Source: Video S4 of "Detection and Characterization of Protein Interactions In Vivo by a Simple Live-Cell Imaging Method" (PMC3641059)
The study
The authors develop PICT, an assay in living budding yeast (Saccharomyces cerevisiae). Rapamycin links an FRB-tagged bait protein to an FKBP-tagged anchor, Pil1-RFP-FKBP, which sits at small static sites on the plasma membrane. A GFP-tagged prey that binds the bait should be carried to the same sites. The strains are made rapamycin resistant (tor1-1, FPR1 deleted).

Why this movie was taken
It combines PICT with fluorescence recovery after photobleaching (FRAP), for a pair of endocytic proteins. The bait is Ede1-FRB and the prey is Syp1-GFP. The single grey channel shows GFP, so brightness reports Syp1-GFP; the anchor and bait are not shown. A 488 nm laser bleaches one spot, and the arrow marks the bleached anchoring platform. The printed clock runs from -4.0 s to 19.6 s over 59 frames (about 0.4 s apart); negative times presumably precede the bleach. No scale bar is given.

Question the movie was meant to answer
After one anchoring platform is bleached, does its Syp1-GFP signal change over time, and if so how fast and how far?

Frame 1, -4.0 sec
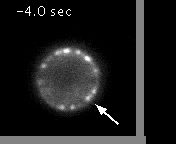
In this budding yeast cell, Syp1-GFP is concentrated in about ten patches at the plasma membrane, over a weaker signal in the cytoplasm, as expected if its bait is holding it at cortical anchors. Syp1, a membrane-binding F-BAR protein, and Ede1, an Eps15-like scaffold, are known to bind each other and to arrive early at endocytic sites, where they help gather cargo and coat before leaving as the vesicle forms. PICT diverts this pair: rapamycin clamps Ede1-FRB to Pil1-RFP-FKBP in eisosomes, stable Pil1-built membrane domains, and Syp1 should follow by binding Ede1. Since anchor and bait are unseen, some patches could instead be ordinary endocytic sites.

The patches differ in brightness, probably because platforms hold different amounts of Ede1 and Syp1 or lie differently in focus. The arrowed platform is moderately bright, with a close neighbour along the cortex, and is still unbleached. The diffuse interior signal suggests a soluble Syp1 pool that could supply replacements.

Bleaching will destroy fluorescence without removing the protein. Signal can then return only if bleached Syp1 leaves and fluorescent Syp1 takes its place, or if new binding sites fill. Fast recovery would indicate a dynamic Syp1–Ede1 link; little recovery, long-lived binding.

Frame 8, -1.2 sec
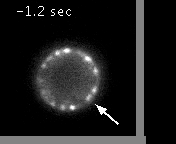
The bleach has not yet happened, and the arrowed platform keeps its Syp1-GFP, staying in place beside its neighbour with only modest flicker. Most other patches also hold position, as expected if Syp1 is tethered to static eisosomes, though under three seconds is too short to rule out ordinary endocytic sites.

The amount of signal per patch is less constant. One patch between the two brightest on the upper cortex fades over about 1.5 s into the general membrane signal, while a patch on the right flank and one at the bottom brighten where they are, and a weak one appears beside the bottom pair. Syp1 may be leaving some sites and loading onto others, and the fading patch could be an endocytic site losing its Syp1. Small focal shifts could also contribute, since such patches are smaller than the depth of focus.

Any recovery at the arrow must therefore exceed these spontaneous swings to count as exchange.

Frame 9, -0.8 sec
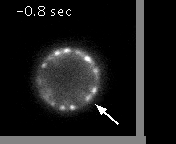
Syp1-GFP stays at the same cortical sites over these 0.4 s, and the arrowed platform is still unbleached. It keeps most of its signal beside its neighbour, so it enters the bleach with its Syp1 largely in place.

The patches' brightness again shifts in both directions without the patches moving: the right-flank patch dims, while the two bottom patches become more nearly equal as the brighter one weakens and the other strengthens. The right-flank patch's earlier brightening has therefore not lasted, which weakens my suggestion that Syp1 was loading there. Swings this quick and reversible are more likely photon noise or slight focal movement than net binding or loss, although rapid Syp1 turnover cannot be excluded. Steady brightness would not rule out exchange either, since arrivals can balance departures; the bleach is needed to reveal that hidden turnover.

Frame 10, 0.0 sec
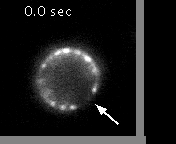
The laser has now destroyed most of the Syp1-GFP fluorescence at the arrowed platform, leaving about a fifth of its former excess over the surroundings, so the recovery clock starts here. Loss this abrupt and confined is bleaching, not unbinding: the Syp1 molecules are presumably still bound, only dark. The plasma membrane on either side and the adjacent interior have darkened too. The close neighbour also loses about a sixth of its brightness, so the pulse probably caught some of its Syp1 and it is not an untouched reference.

The far cortex brightens by about a fifth at the same moment, while the cell's total brightness stays level despite the bleach. The display has evidently been re-levelled, so brightness from here on reports a site's share of the remaining fluorescent Syp1, and the true losses are larger than they look. Fluorescent Syp1 is left to supply replacements, but from a reduced pool.

The local interior shadow probably reflects incomplete mixing, since Syp1 is among the slower-diffusing endocytic proteins in the cytoplasm (PMC4299599), or bleached cortex above and below focus. The faded upper patch gains more than the rest of the far cortex, which argues against lasting loss of its Syp1.

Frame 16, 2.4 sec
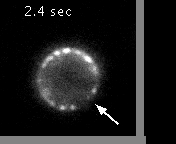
Soluble Syp1-GFP remixes faster than the bleached platform exchanges its bound Syp1, although remixing explains only part of the interior shadow. The cytoplasm beside the arrow rises within about a second to the level of the cell centre, as mixing would produce. Before the pulse, however, this region was about a third brighter than the centre, and relative to the unbleached side it has regained only about 60% of its former level. Bleached cortex above and below focus, the other explanation I offered, probably accounts for the lasting deficit.

Some fluorescent Syp1 therefore already reaches the platform, yet the membrane there stays at 10–15% of its former excess until 1.6 s, with a faint haze at 2.0 s and a weak spot at 2.4 s, about a quarter of the original patch. That spot may be the first replacement molecules, but it is within the flicker of a single frame.

Slow release is a likely brake: dark Syp1 probably still occupies its Ede1 sites. Diffusion along the membrane is not visibly filling the gap, since the close neighbour and the bottom patches stay put without spreading into it.

Elsewhere a weak patch on the upper left cortex brightens, so local signal still varies without bleaching.

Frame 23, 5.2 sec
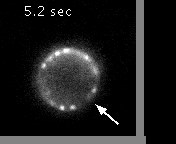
The bleached platform holds only about 30% of its original excess of fluorescent Syp1 five seconds after the pulse, so exchange of most of the bound pool is slow. The small gain first seen at 2.4 s has nevertheless lasted: it loses its spot shape by 3.2 s, but the signal stays at much the same low level, as haze, until a faint streak beside the close neighbour shows at 5.2 s. A few fresh molecules may have bound early, or Syp1 may have spread thinly over the bleached membrane, which also brightens slightly. If all the bound Syp1 can exchange, half of it must take longer than this to turn over; a stably held fraction is equally possible.

Unbleached sites change more. On the upper left cortex, Syp1 sharpens into a compact patch that persists from 4.4 s, while the bright upper right patch dims over about two seconds. The bottom patches do not dim with it, so cell-wide bleaching cannot explain this. Local Syp1 gain and loss, perhaps at ordinary endocytic sites, or slight focal movement could.

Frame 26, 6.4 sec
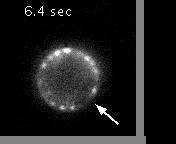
The bleached platform gains no lasting fluorescent Syp1 in this interval, so by 6.4 s little of its bound pool has visibly exchanged. The faint streak beside the close neighbour weakens rather than building into a patch, leaving only a short haze against the neighbour's edge. The neighbour itself stays bright, so a general loss of focus in this part of the cortex is unlikely to be hiding recovery. This still fits Syp1 staying bound for many seconds, but it cannot separate slow release from a permanently held fraction.

Syp1 signal elsewhere keeps redistributing modestly. The upper left patch weakens, so the compact state I described was short-lived. Both bottom patches dim, a weak patch beside them is clearer only at 6.0 s, and the two brightest upper patches hold. Because these changes differ between sites, slight focal tilt or local Syp1 turnover explains them better than cell-wide bleaching alone.

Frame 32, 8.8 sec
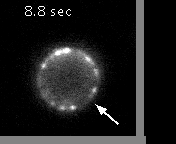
The bleached platform makes no net gain in fluorescent Syp1, which stays at about a quarter to a third of its original excess. The faint signal beside the close neighbour dips at 7.2 s, lengthens toward the arrowed site, is clearest at 8.4 s and is back to its usual low level at 8.8 s, so the 8.4 s rise is a single-frame flicker. No distinct patch has re-formed. A small exchanged fraction, with most of the bound Syp1 still dark, fits this level trace. Outward spread from the neighbour is unlikely, because its core stays put and compact. Since soluble Syp1 began remixing within about a second, slow release of dark molecules from Ede1 remains a good explanation for the delay.

The two bottom patches change in opposite directions: the one nearer the arrow dims until 7.2 s and then brightens, while its partner weakens. Signal also fills in between the two brightest upper patches. Such site-specific changes fit local Syp1 exchange or slight focal shifts, and they are as large as anything seen at the arrow.

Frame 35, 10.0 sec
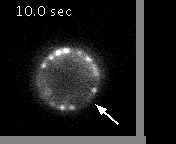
At ten seconds the bleached platform still has not rebuilt its Syp1-GFP patch, so most of its bound pool probably remains dark Syp1 that has not let go of Ede1. The signal between the close neighbour and the arrowed site weakens to a short streak at 9.6 s and returns as a faint haze at 10.0 s, while the neighbour stays compact. It remains near a quarter of the original excess, as it has since 2.4 s. A flat level for this long suits a small exchanged fraction; steady release of a single bound population should have kept adding signal.

On the upper left cortex, Syp1 sharpens by 9.6 s into a distinct patch between the bright pair and its lower neighbour, and it remains at 10.0 s. This could be local recruitment or a site coming into focus. The bottom patches reverse their earlier trend, the one nearer the arrow dimming as its partner brightens; such back-and-forth suggests focal shifts or noise more than lasting exchange.

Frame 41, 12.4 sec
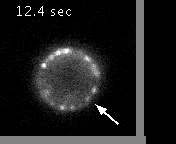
The bleached platform is now regaining fluorescent Syp1, ending the flat stretch that lasted until about 10 s. Signal at the arrowed site begins to rise at 10.8 s and is clear from 11.2 s onward, first as a haze and streak and by 12.4 s as a small spot separate from the close neighbour. That separation favours new Syp1 binding at the platform's own sites over spread from the neighbour. The spot is still dimmer than the patch before bleaching, but at 11.2–12.4 s it carries roughly half of the original excess, measured against the fluorescent Syp1 that remains in the cell. About half of the bound pool may therefore have exchanged.

The close neighbour dims modestly as the spot appears, so a slight focal shift along this stretch of cortex could contribute. The bottom patch nearer the arrow also fades after 11.2 s, and the upper left patch loses its sharpness by 12.4 s while its lower neighbour brightens. The spot must persist to count as true exchange.

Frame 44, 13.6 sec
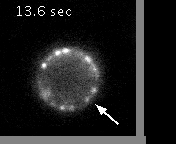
The bleached platform keeps its regained fluorescent Syp1 and adds to it, which supports slow exchange. The spot blurs into a haze at 12.8 s, is still faint at 13.2 s, and at 13.6 s is again a distinct spot at the same place, separate from the close neighbour. Its return to a fixed position suggests new Syp1 binding Ede1 sites still held there. The neighbour keeps its signal at 12.8 s while the spot weakens, and both are visible at 13.6 s, so the trade-off I noted at 12.4 s does not repeat and a focal shift between them is less likely to explain the spot.

The patch remains below its pre-bleach brightness but has climbed from about half to about two-thirds of its original excess, measured against the cell's remaining fluorescence. Much of the bound Syp1 therefore seems exchangeable, with the rest still dark after 13.6 s.

Elsewhere, the upper right patch smears along the cortex at 13.2 s and is compact again at 13.6 s. So rapid a reversal fits noise or focal movement better than net binding, and shows why single-frame gains at the arrow need caution.

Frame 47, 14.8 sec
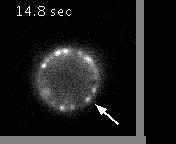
The bleached platform has regained most of its fluorescent Syp1: its spot is present in every frame from 13.6 s, jumps at 14.0 s and holds that level through 14.8 s, when it is compact and slightly brighter than the close neighbour. Growth at one fixed place fits dark Syp1 leaving Ede1 and fluorescent Syp1 from the cytoplasm taking the freed sites. The excess is now over four-fifths of the original relative to the cell's remaining fluorescence, so a large part of the bound pool seems exchangeable within about 15 s.

The close neighbour dims from 14.4 s, reviving the possibility that a small focal shift exaggerates the gain, and it is a poor yardstick because the pulse also took part of its signal. Focus alone is a poor explanation for a rise seen across several frames, but a new endocytic site assembling here could also supply fresh Syp1. The two bottom patches hold their places with little net change, and most other sites only flicker.

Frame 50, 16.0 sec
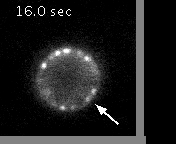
The bleached platform keeps its regained Syp1-GFP close to its original level. The spot is strongest at 15.2 s, stays distinct at 15.6 s, then weakens at 16.0 s to a dimmer patch joined to the close neighbour by a faint bridge. Because the spot has stayed at one place for more than two seconds, replacement of dark Syp1 at fixed Ede1 sites remains the best explanation. Averaged over these frames its excess is about nine-tenths of the pre-bleach value, relative to the fluorescence left in the cell.

The neighbour regains signal from 15.2 s and is the brighter of the two by 16.0 s, so the comparison at 14.8 s was flattered by a momentarily dim neighbour. A small endocytic site losing Syp1 could also explain the platform's dimming, but one weaker frame cannot show net loss.

Elsewhere, the patch below the bright upper pair stays strong through 16.0 s, so unbleached sites still hold ample fluorescent protein. Steady brightness does not show that imaging is harmless: the picture grows grainier at constant total brightness, as expected if fluorescence is fading behind a re-levelled display.

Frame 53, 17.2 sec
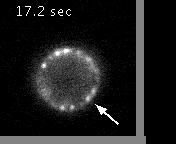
The bleached platform recovers from its dip at 16.0 s and again holds a distinct pool of fluorescent Syp1, now about as strong as before the bleach relative to what remains fluorescent in the cell. The spot is compact at 16.4 s and is at least as bright as the close neighbour through 17.2 s. Its quick return at the same place argues against my suggestion at 16.0 s that a small endocytic site was losing Syp1. Fixed binding sites, probably Ede1 on the anchor, that slowly swap dark Syp1 for fluorescent Syp1 remain the better explanation. The neighbour is weaker than at 16.0 s and was itself partly bleached, so it flatters the comparison; the platform's return to its own former level is the stronger evidence.

The bottom patch nearer the arrow brightens until it nearly matches its partner, while the upper right patch fades into a diffuse cortical band. These opposite changes fit slight focal tilt or local Syp1 turnover; uniform imaging bleaching alone cannot produce them.

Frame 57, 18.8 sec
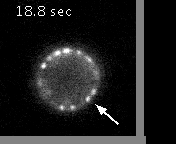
The bleached platform holds its regained Syp1-GFP in every frame and by 18.8 s carries a bright, compact spot at least as strong as the close neighbour. The neighbour is also distinct at 18.4 and 18.8 s, so the comparison no longer depends on a dimmed neighbour. The platform has stayed at about its pre-bleach level since 16.4 s, relative to the fluorescence left in the cell. Fluorescent Syp1 has therefore probably replaced most of the dark molecules, showing that most of the bound pool can exchange within about 20 s.

The time course is less simple. Plain release and rebinding should recover fastest at first, yet this site sat near a quarter to a third of its signal until about 10 s and then climbed within about five seconds. Few molecules and focal drift may have distorted the curve, or newly recruited Syp1, perhaps at an endocytic site, may contribute.

The upper right patch is compact again at 17.6 s before re-blurring, so its fading was not simple Syp1 loss. The weak upper left patch reappears at its old position from 18.4 s.

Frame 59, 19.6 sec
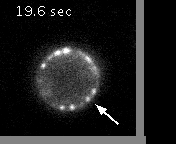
The bleached platform ends the movie holding a distinct pool of fluorescent Syp1 at about its pre-bleach level, relative to the fluorescence left in the cell. Its spot dims at 19.2 s and is compact at 19.6 s at the same place, now about as bright as the close neighbour because the neighbour has strengthened. The small drop from 18.8 s is within the flicker seen before the bleach.

Over the whole movie, the interior beside the platform partly refills in about a second, while the platform itself waits about 10 s, passes half recovery at roughly 12–13 s and is level from about 16 s. Turnover of bound Syp1, probably its release from Ede1, therefore sets the pace better than supply does. The level stretch lasts only about three seconds, and the display is re-levelled, so a small permanently held fraction cannot be excluded. Exchange of Ede1 itself, carrying Syp1 with it, or a nearby endocytic site could contribute, because bait and anchor are unseen.

The weak upper left patch fades again into a streak, so its return was only flicker.

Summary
In this yeast cell, Syp1-GFP sits in discrete patches at the plasma membrane over a weaker interior signal. The assay design implies that Ede1-FRB, clamped by rapamycin to Pil1 anchors in eisosomes, holds Syp1 at many of these sites, though anchor and bait are unseen. From -4.0 s until the bleach, patches held position but flickered. At 0.0 s the laser darkened the Syp1-GFP at the arrowed platform, nearby membrane and adjacent interior, and took part of the close neighbour's signal. The adjacent interior partly refilled within about a second, so some fluorescent Syp1 reached the platform early. The platform rose to a quarter to a third of its original excess by about 2.4 s and stayed there until about 10 s. It then climbed steeply between about 11 and 15 s and stayed near its pre-bleach level, relative to the fluorescence left in the cell, from about 16 to 19.6 s. Recovery in place, with neighbouring patches fixed, suggests that dark Syp1 leaves and fluorescent Syp1 replaces it. In the same study's movie of a bait dimerized to the anchor (Exo70), the bleached site stays almost dark for minutes, so the rapamycin link itself probably does not exchange. That favours Syp1 leaving Ede1 as the pace-setting step, although Ede1 bound to other Ede1 could still swap.

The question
Yes, the signal changes: Syp1-GFP at the platform falls to about 10–20% of its former excess and then returns. Recovery passes half at roughly 12–13 s and is essentially complete by about 16 s, measured against what remains fluorescent in the cell. The movie therefore answers that recovery occurs within about 20 s and shows that most bound Syp1 there can probably exchange. Absolute recovery cannot be read, because the display appears re-levelled frame by frame and hides both the loss caused by the pulse and fading during imaging. Flicker of about 10%, possible focal drift and a level stretch of only about three seconds also make the half-time and mobile fraction from one platform approximate.

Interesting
First, recovery is S-shaped: a small early gain, a flat stretch to about 10 s, then a rise, whereas simple exchange should be fastest at first. This could reflect cooperative F-BAR assembly, release in clusters, a focal shift or a new endocytic site at the same place. I am fairly confident of the shape in this movie, less of its cause. Averaging many bleached platforms, with Pil1-RFP and an endocytic coat marker imaged alongside, would test it.

Second, Syp1 here turns over in seconds, on the same scale as Ede1 at ordinary endocytic sites, which recovers with a half-time of 7.8 s (PMC9064294). The Syp1–Ede1 bond was among the weaker interactions detected in yeast cytoplasm (PMC4299599), so rapid prey exchange on a fixed anchor is plausible. Bleaching Ede1-GFP on the same anchor would separate exchange of Syp1 from exchange of Ede1.

Third, unbleached sites diverge: the upper right patch changes from compact at -4.0 s to a dimmer band by 18.8 s, while the patch below the bright upper pair on the left strengthens from about 10 s and stays bright. Syp1 may redistribute between sites, though focal tilt is equally plausible. Fast z-stacks with the anchor visible could distinguish these.

